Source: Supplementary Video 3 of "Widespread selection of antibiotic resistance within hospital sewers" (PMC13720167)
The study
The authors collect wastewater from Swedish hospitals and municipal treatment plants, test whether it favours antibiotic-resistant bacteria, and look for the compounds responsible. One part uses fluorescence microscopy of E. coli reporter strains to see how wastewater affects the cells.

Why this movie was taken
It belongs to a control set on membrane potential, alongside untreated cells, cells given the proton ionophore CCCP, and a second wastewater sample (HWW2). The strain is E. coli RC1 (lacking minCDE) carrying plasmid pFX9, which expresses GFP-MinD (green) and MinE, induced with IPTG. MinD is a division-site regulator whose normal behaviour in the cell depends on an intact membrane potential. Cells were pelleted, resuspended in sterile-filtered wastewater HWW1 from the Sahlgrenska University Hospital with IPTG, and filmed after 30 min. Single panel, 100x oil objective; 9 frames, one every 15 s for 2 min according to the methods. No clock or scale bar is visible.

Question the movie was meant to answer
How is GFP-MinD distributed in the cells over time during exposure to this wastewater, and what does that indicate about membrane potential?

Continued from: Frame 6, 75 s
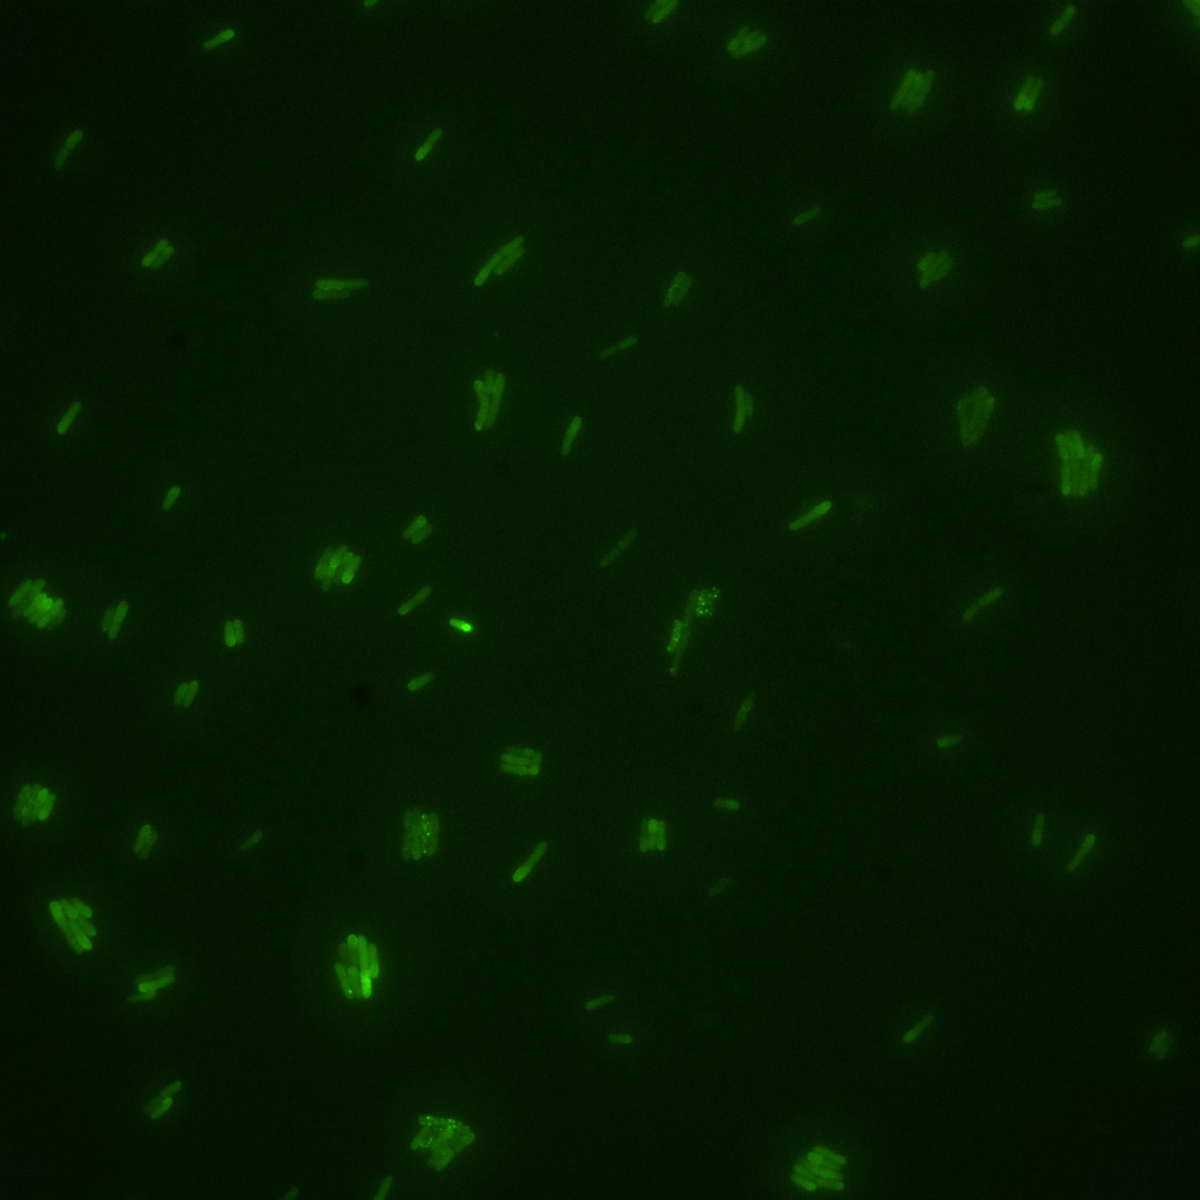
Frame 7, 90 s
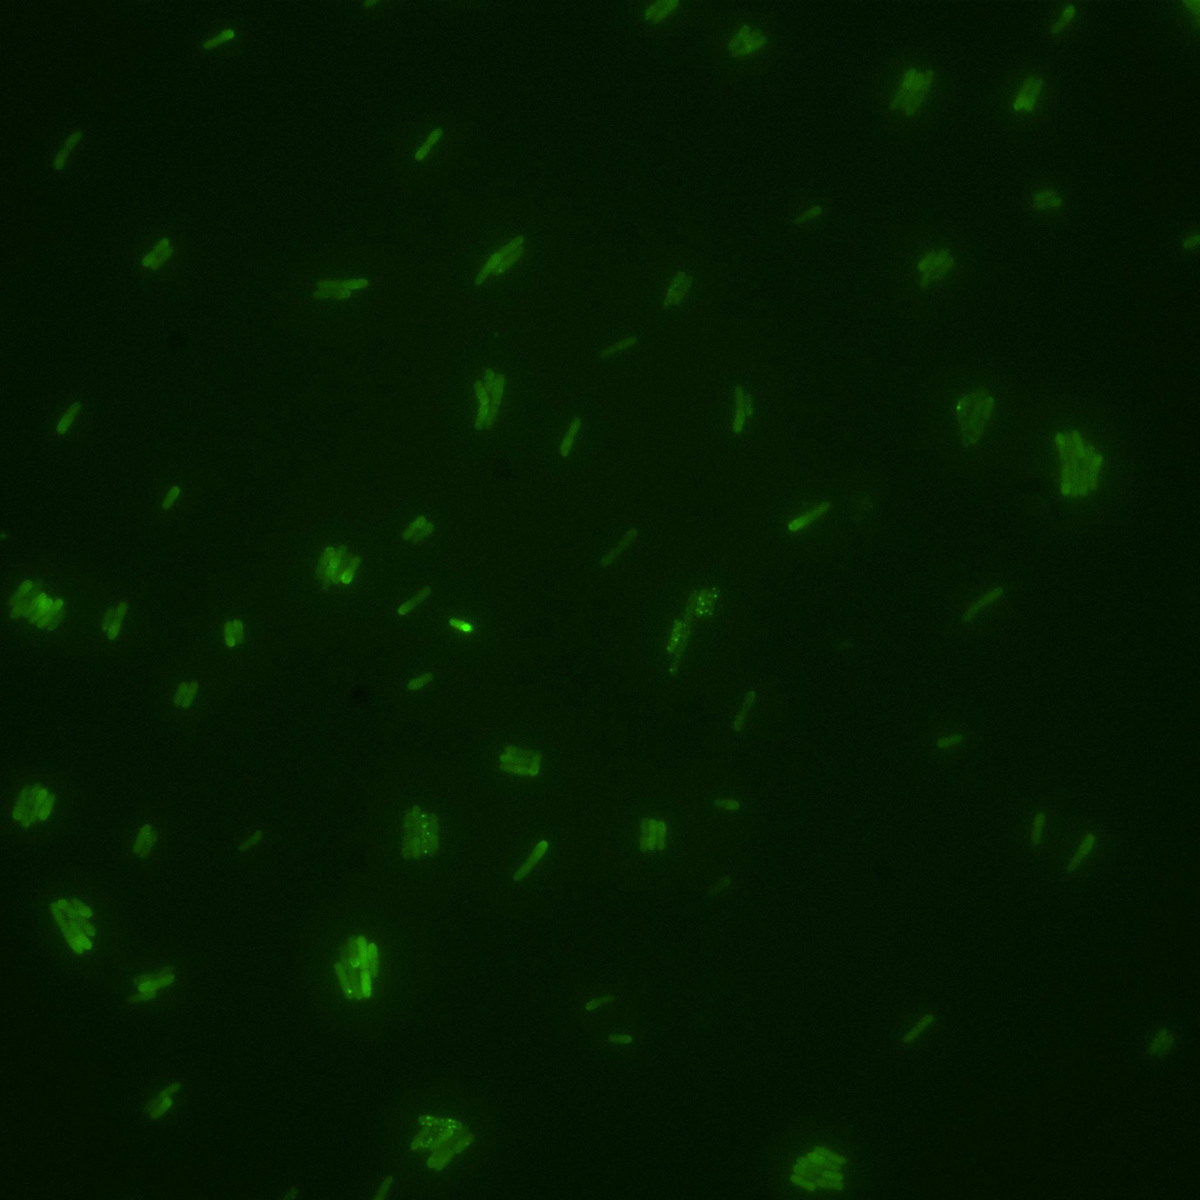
MinD keeps alternating between zones. At least eight of 25 isolated rods have sent their GFP-MinD caps to the opposite pole since 75 s, and the upper cell of a small stacked group has done the same. The long, faint rod, nearly even at 60 and 75 s, again has more MinD toward its ends. It alternated at every frame up to 45 s, then looked even, so its cycle probably drifts in and out of step with the 15 s sampling; no single interval between its filled ends gives its period. The second faint rod has moved MinD from midcell to its ends, which adds support for multi-zone cycling. MinE probably continues to clear occupied membrane while MinD-ATP rebinds elsewhere, so these cells still show no CCCP-like collapse, although partial depolarisation remains possible.

The very bright short cell keeps the same distribution, making a stalled or saturated pattern more likely, perhaps from excess MinD over MinE. The densest punctate cells keep their foci. The bright focus at the edge of another cluster is back at the place it held at 0 and 45 s, which again fits a compact polar cap that comes and goes with the oscillation.

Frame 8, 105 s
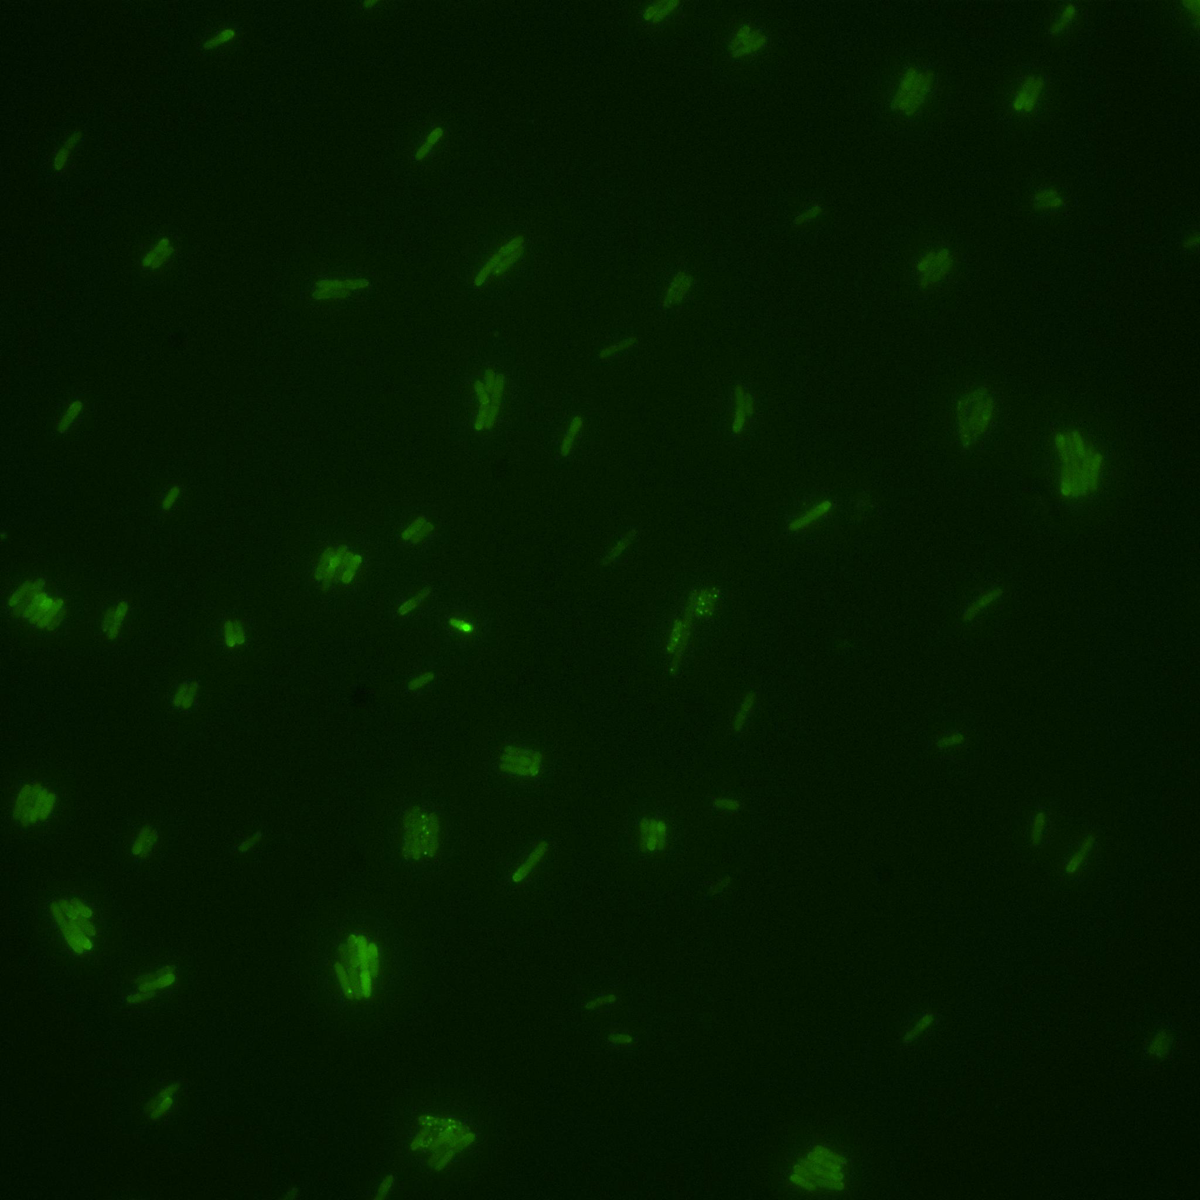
MinD is still oscillating, and the caps have swung again in both isolated and grouped cells. At least eight of 25 isolated rods have moved their GFP-MinD cap to the opposite pole since 90 s, and so has the middle cell of a small stacked group. In one crowded cluster, a cell with a strong cap at one end now has MinD at both, probably at handover, as MinE clears the old pole and MinD-ATP rebinds at the new one.

The long, faint rod has drawn MinD from its ends back to a strong midcell band, so its near-even spell at 60 to 75 s was a phase of the cycle and not decay of the pattern. Nearly two minutes of exchange implies sustained ATP supply and membrane binding, without ruling out partial depolarisation.

The very bright short cell still shows no exchange. The cluster-edge focus that was bright at 90 s has faded while MinD gathers in weaker spots toward the other end, as a polar cap would; the densest punctate cells keep their foci in place.

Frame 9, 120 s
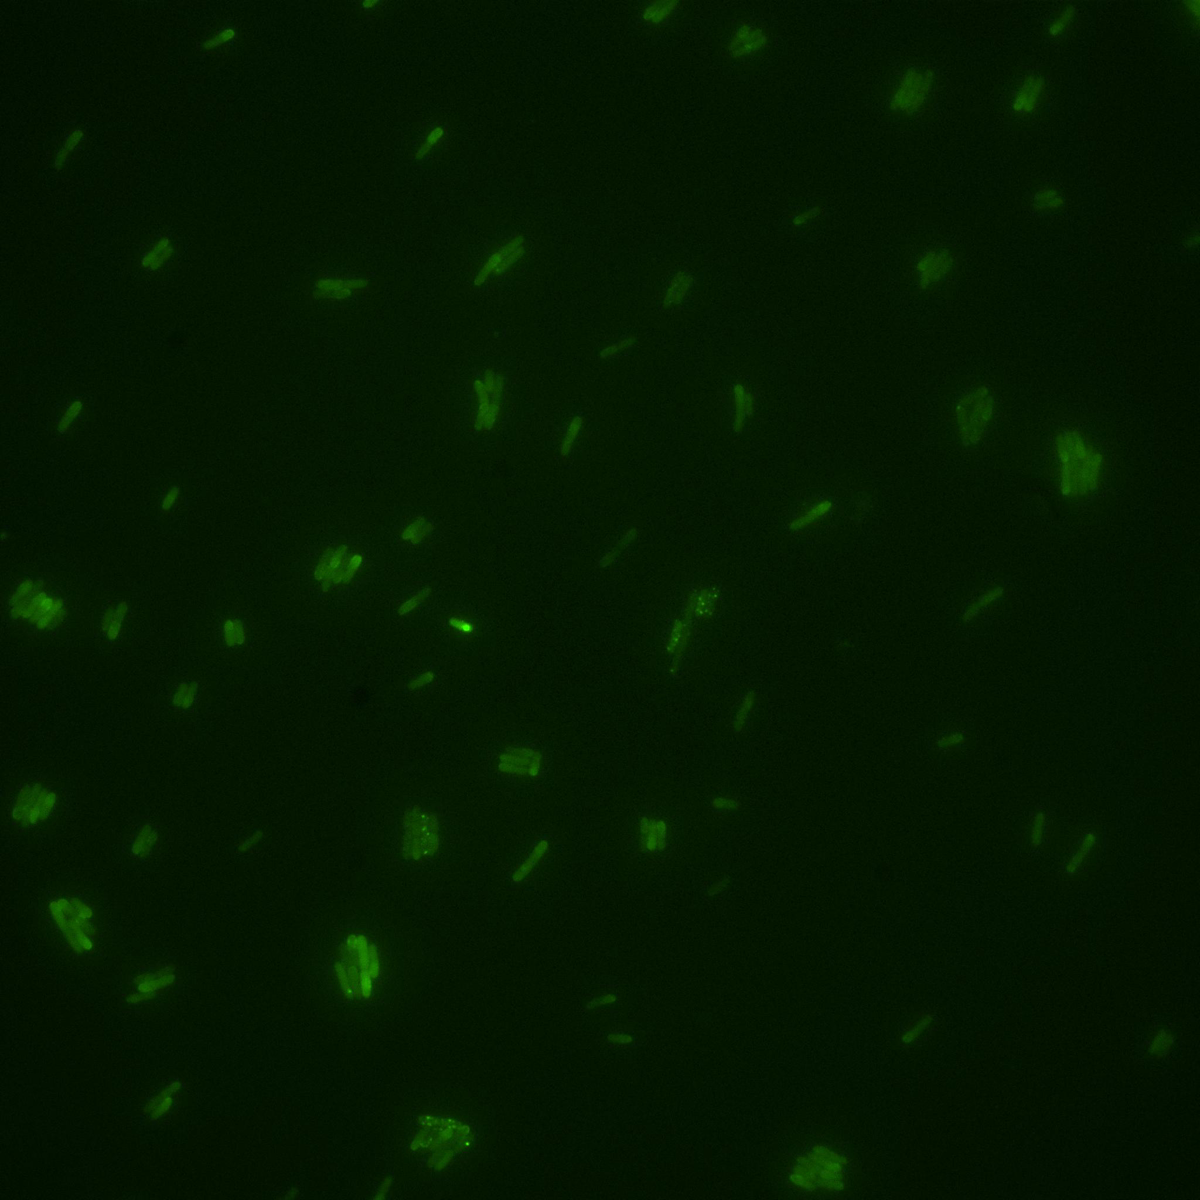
MinD is still swinging between poles in the last frame. At least five of 25 isolated rods have moved their GFP-MinD cap to the opposite end since 105 s, as has one cell of a tight pair. A cell in a crowded cluster with MinD at both ends now holds it mainly at one, as expected if MinE finished clearing one pole while MinD-ATP gathered at the other.

The long, faint rod has emptied its centre and looks fuller toward its ends. Over the whole series a cycle near 25 s or near 36 s fits it equally well, and about 10 s would too, because frames 15 s apart cannot tell these apart.

The very bright short cell never exchanged MinD between its ends, nor did the densest punctate cells, whose foci stay in place. A bright focus reappears at a cluster edge exactly where one shone at 45 s, and the alternating focus in the other cluster brightens again. Such foci come and go with MinD exchange in smooth cells.

All but one of the isolated rods changed zone at least once, and almost all clusters changed too. Untreated cells in the companion movie do the same, whereas CCCP-treated cells do not. This argues strongly against a population-wide, CCCP-like collapse; partial depolarisation, or damage in the punctate minority, remains possible.

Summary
In healthy E. coli, ATP-bound MinD dimers bind the inner membrane through an amphipathic helix. MinE triggers hydrolysis and release, and MinD rebinds where MinE is sparse. Membrane potential strengthens this binding. After about 30 min in HWW1, nearly all resolvable cells still moved GFP-MinD between zones: 22 of 25 isolated rods switched the brighter end at least once in 2 min, and two more shifted MinD between centre and ends. In 26 of 27 clusters the pattern changed more than in any CCCP-treated cluster. A long, faint rod alternated between centre and ends at 0, 15, 30 and 45 s, evened out at 60 to 75 s, then resumed, a probable multi-zone oscillation. With frames 15 s apart, cycles near 25 and 36 s fit it equally well. Exceptions are few: a very bright short cell, one-sided throughout, and a punctate minority with fixed foci. The field-wide dimming to about half is probably photobleaching, not MinD loss.

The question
The movie answers the distribution part clearly: GFP-MinD is mostly polar or zonal and keeps switching, with fixed puncta in a few cells. The companion movies make the membrane-potential answer stronger. Untreated cells swing to a similar extent (37 of 41 isolated rods switch ends), as do cells in HWW2 (11 of 13), while none of 41 isolated CCCP-treated rods does. HWW1 therefore does not cause a population-wide, CCCP-like collapse; cells keep usable ATP and MinD-membrane affinity. The movie does not measure potential, so partial depolarisation, or loss in the few non-cycling cells, remains possible. Nor can it show whether HWW1 changes the period: in earlier work it was about 20 s with this plasmid at 37 °C (PMC3793866) and about 40 s at room temperature (PMC2749335), too short to measure safely at this sampling.

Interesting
1. Fixed puncta mark non-oscillating cells beside clusters or neighbours that still cycle. Untreated cells include some too, so wastewater need not be the cause; aggregates, damage or local depolarisation all fit. A potential dye and a permeability dye imaged with GFP-MinD would separate these.

2. The very bright short cell never swings. Its cap seems to sharpen only because the clipped bright side fades less on the image than the dim side. The untreated movie also has very bright cells that hardly change, so high expression, perhaps excess MinD over MinE, is a better guess than wastewater, with moderate confidence. Titrating IPTG, with shorter exposures, would test this.

3. Some foci at cluster edges are probably not aggregates. One is bright at 0, 45 and 90 s and gives way to a spot at the opposite end at 30 s; another recurs at one place at 45 and 120 s. They are probably MinD concentrated briefly into a compact polar spot, whereas foci in the densest punctate cells stay in place. I am fairly sure of the difference, less of the cause. Imaging every 1–2 s with z-stacks, and a membrane-binding MinD mutant, could test it.

